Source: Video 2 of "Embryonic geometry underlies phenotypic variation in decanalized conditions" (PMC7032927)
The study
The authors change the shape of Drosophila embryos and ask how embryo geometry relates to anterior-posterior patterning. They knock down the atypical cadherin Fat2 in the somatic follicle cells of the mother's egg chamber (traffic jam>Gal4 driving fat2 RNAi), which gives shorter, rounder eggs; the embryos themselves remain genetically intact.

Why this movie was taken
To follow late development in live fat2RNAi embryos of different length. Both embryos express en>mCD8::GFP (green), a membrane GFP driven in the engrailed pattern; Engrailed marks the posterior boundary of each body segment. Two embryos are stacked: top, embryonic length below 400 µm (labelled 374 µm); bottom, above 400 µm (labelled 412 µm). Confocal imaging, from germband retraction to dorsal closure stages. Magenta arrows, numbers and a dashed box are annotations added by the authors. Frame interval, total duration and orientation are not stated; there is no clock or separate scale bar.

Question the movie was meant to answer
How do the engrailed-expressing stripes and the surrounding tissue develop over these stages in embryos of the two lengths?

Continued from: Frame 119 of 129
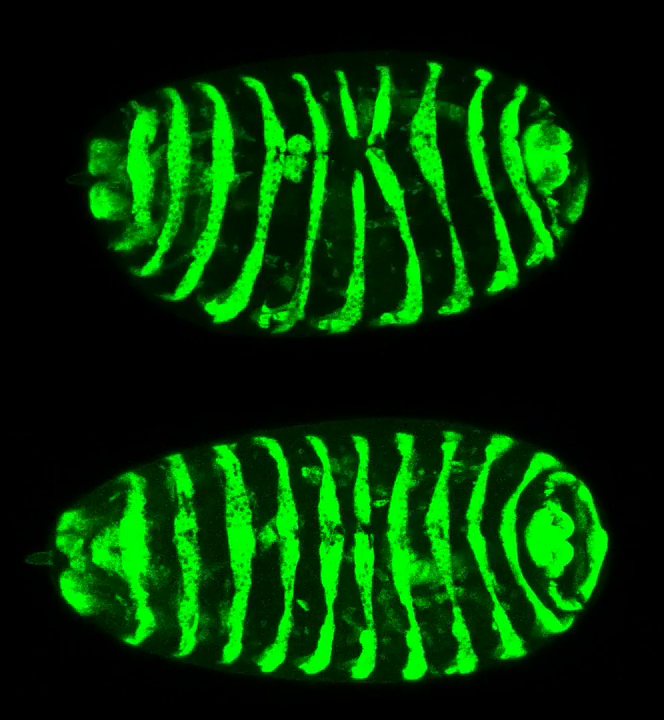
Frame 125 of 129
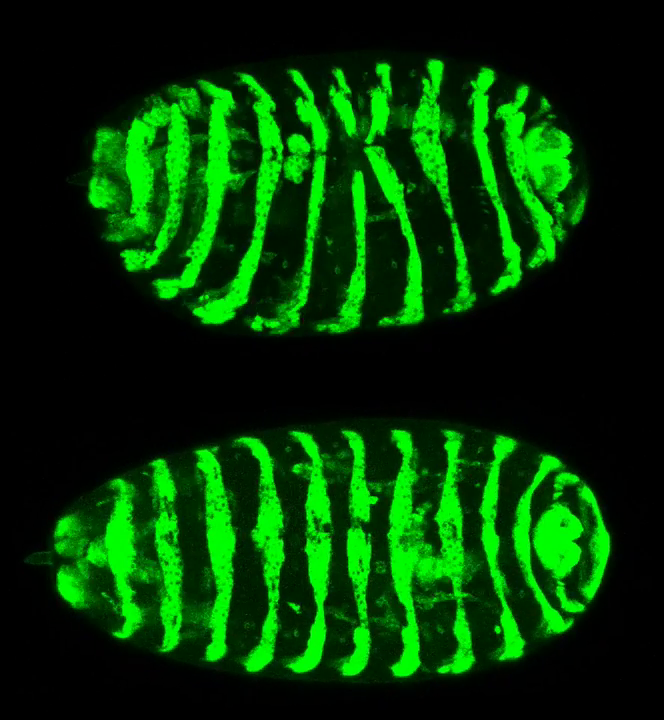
The shorter embryo's muscles are now probably contracting in bursts. Its stripes abruptly buckle and smear along most of the trunk, return almost to their earlier positions, then kink again, mainly along one flank and near the head. Such reversible, uneven distortion largely rules out a passive roll; the jagged edges partly reflect movement during scanning. Between bursts, the internal patches hold still and the sixth pair's tips remain about 25 µm apart, so closure makes no progress and the ground lost earlier is not regained.

The longer embryo remains smooth and continues steadily. Its front bands advance headward with the next few following, and the fourth trunk band slides over the stationary internal patch. Bands behind the closure site shift 7–8 µm tailward, suggesting that the dorsal epidermis is stretching there. Its last open pair narrows to a thin seam, still partner to partner.

Closure in the longer embryo is now more complete than in its sibling, so a simple constant lag no longer fits, although both still retain matched, ordered segments. The shorter embryo retracted its germband first and is the one twitching, so it is probably the older of the two, which makes its open back harder to explain as lateness alone.

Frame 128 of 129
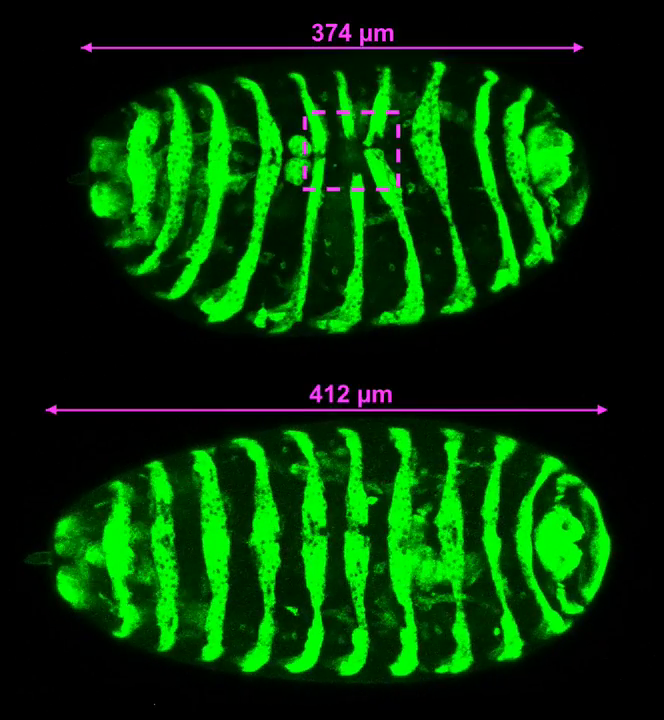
The shorter embryo relaxes from its contraction burst: the kinked stripes spring back to smooth bands and the smeared cells along one flank regroup, supporting reversible muscle twitching over tissue damage to the flank. Its epidermis remains unsealed, however. The sixth stripe's partners still face each other across about 26 µm, in the region the authors box, wider than the roughly 16 µm reached before the first swing. Fine dark lines still part the halves of the fifth and seventh stripes. The opening has therefore not merely stalled; it has partly reopened.

The longer embryo's first six bands edge headward while the posterior ones hold their place, so head involution continues. Its matching sixth pair nearly joins, leaving only a small notch.

About ten ordered trunk stripes remain visible in both embryos, the number expected for T1–A7, so segment patterning appears to have adapted to 374 µm. The open back therefore looks like a failure of final sealing rather than a missing segment. Twitching before the seam is firm, or a changed distance or tension in a rounder egg, could be the cause; one embryo per length cannot distinguish these or show whether closure finishes later.

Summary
In eggs made short by loss of maternal Fat2, normal-genotype embryos build a segmented epidermis and then reshape it. There is no clock, so times are frames. GFP accumulates in posterior-compartment cells, revealing stripes between about frames 17 and 34 as slow germband retraction begins. Retraction becomes fast from about frame 35 in the shorter embryo, and about ten frames later in the longer, carrying the stripes tailward in order and exposing yolk and amnioserosa by frame 67. From about frames 67–83, the flanks' epidermis spreads dorsally. Opposing engrailed cells meet partner to partner, starting at both ends of the opening and ending at the sixth trunk stripe. Known drivers are amnioserosa contraction, leading-edge actomyosin and filopodial matching; none is labelled here.

From frames 83–92 in the shorter embryo, and about 97–101 in the longer, the presumed dorsal ridge and front trunk bands slide headward as head involution begins. Bands behind the closing gap drift a little tailward, so the dorsal epidermis probably stretches in both directions. The shorter embryo leads until about frame 109. Its last gap narrows to about 16 µm at frame 112, widens at the first abrupt body movement, and is about 26 µm at the end; from frame 113 it twists and buckles reversibly, probably by muscle contraction. The longer embryo nearly seals by frame 128.

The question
The movie answers this partly. Embryos of both lengths form about ten ordered trunk stripes, matching T1–A7, with similar early spacing (about 42 and 40 µm at frame 34), and show the same sequence of retraction, closure and head involution (frames 34, 67, 101, 128). In both, the sixth stripe, A3 if counted from T1, is last to close, as in normal embryos (PMC6469929). I see no stripe missing or fused at 374 µm, so segment patterning appears to tolerate this shape.

The surrounding tissue differs. In the shorter embryo the sixth pair stays apart and fine lines part the fifth and seventh (boxed area, frame 128), while the longer embryo's epidermis almost joins. The shorter embryo was ahead in retraction and is the one twitching, so lateness alone does not explain this. One embryo per length, possibly of different ages, cannot show that length causes it or whether closure finishes later. Ventral and hidden terminal segments remain unassessed.

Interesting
1. *Closure stalls and partly reopens as body movements begin (shorter embryo, frames 109–128).* Twitching may tear a seam that is not yet firm, or rounder geometry may widen the gap or alter tension. I am confident that the gap widened, unsure of its cause. Image many lengths to hatching with labelled cadherin and myosin, use laser cuts to compare tension, and block muscle activity.

2. *Paired GFP-positive patches lie beneath the dorsal skin (both embryos, clearest in the shorter).* Successive bands pass over them, and in frame 128 two rounded bodies flank the shorter embryo's midline behind the fourth band. I am fairly sure they are internal; brain lobes or lymph glands are guesses. Optical sections with Elav and Odd-skipped staining could discriminate.

3. *Headward movement recruits epidermis progressively tailward (longer embryo, frames 101–113).* The third trunk band moves only about 6 µm in frames 101–104, then about 15 µm by frame 109. Head involution may pull a sheet held by the trunk, with freshly sealed skin transmitting the stretch. I am moderately confident of the stretch, less of the pulling. Track cell areas, then cut between bands and measure recoil.

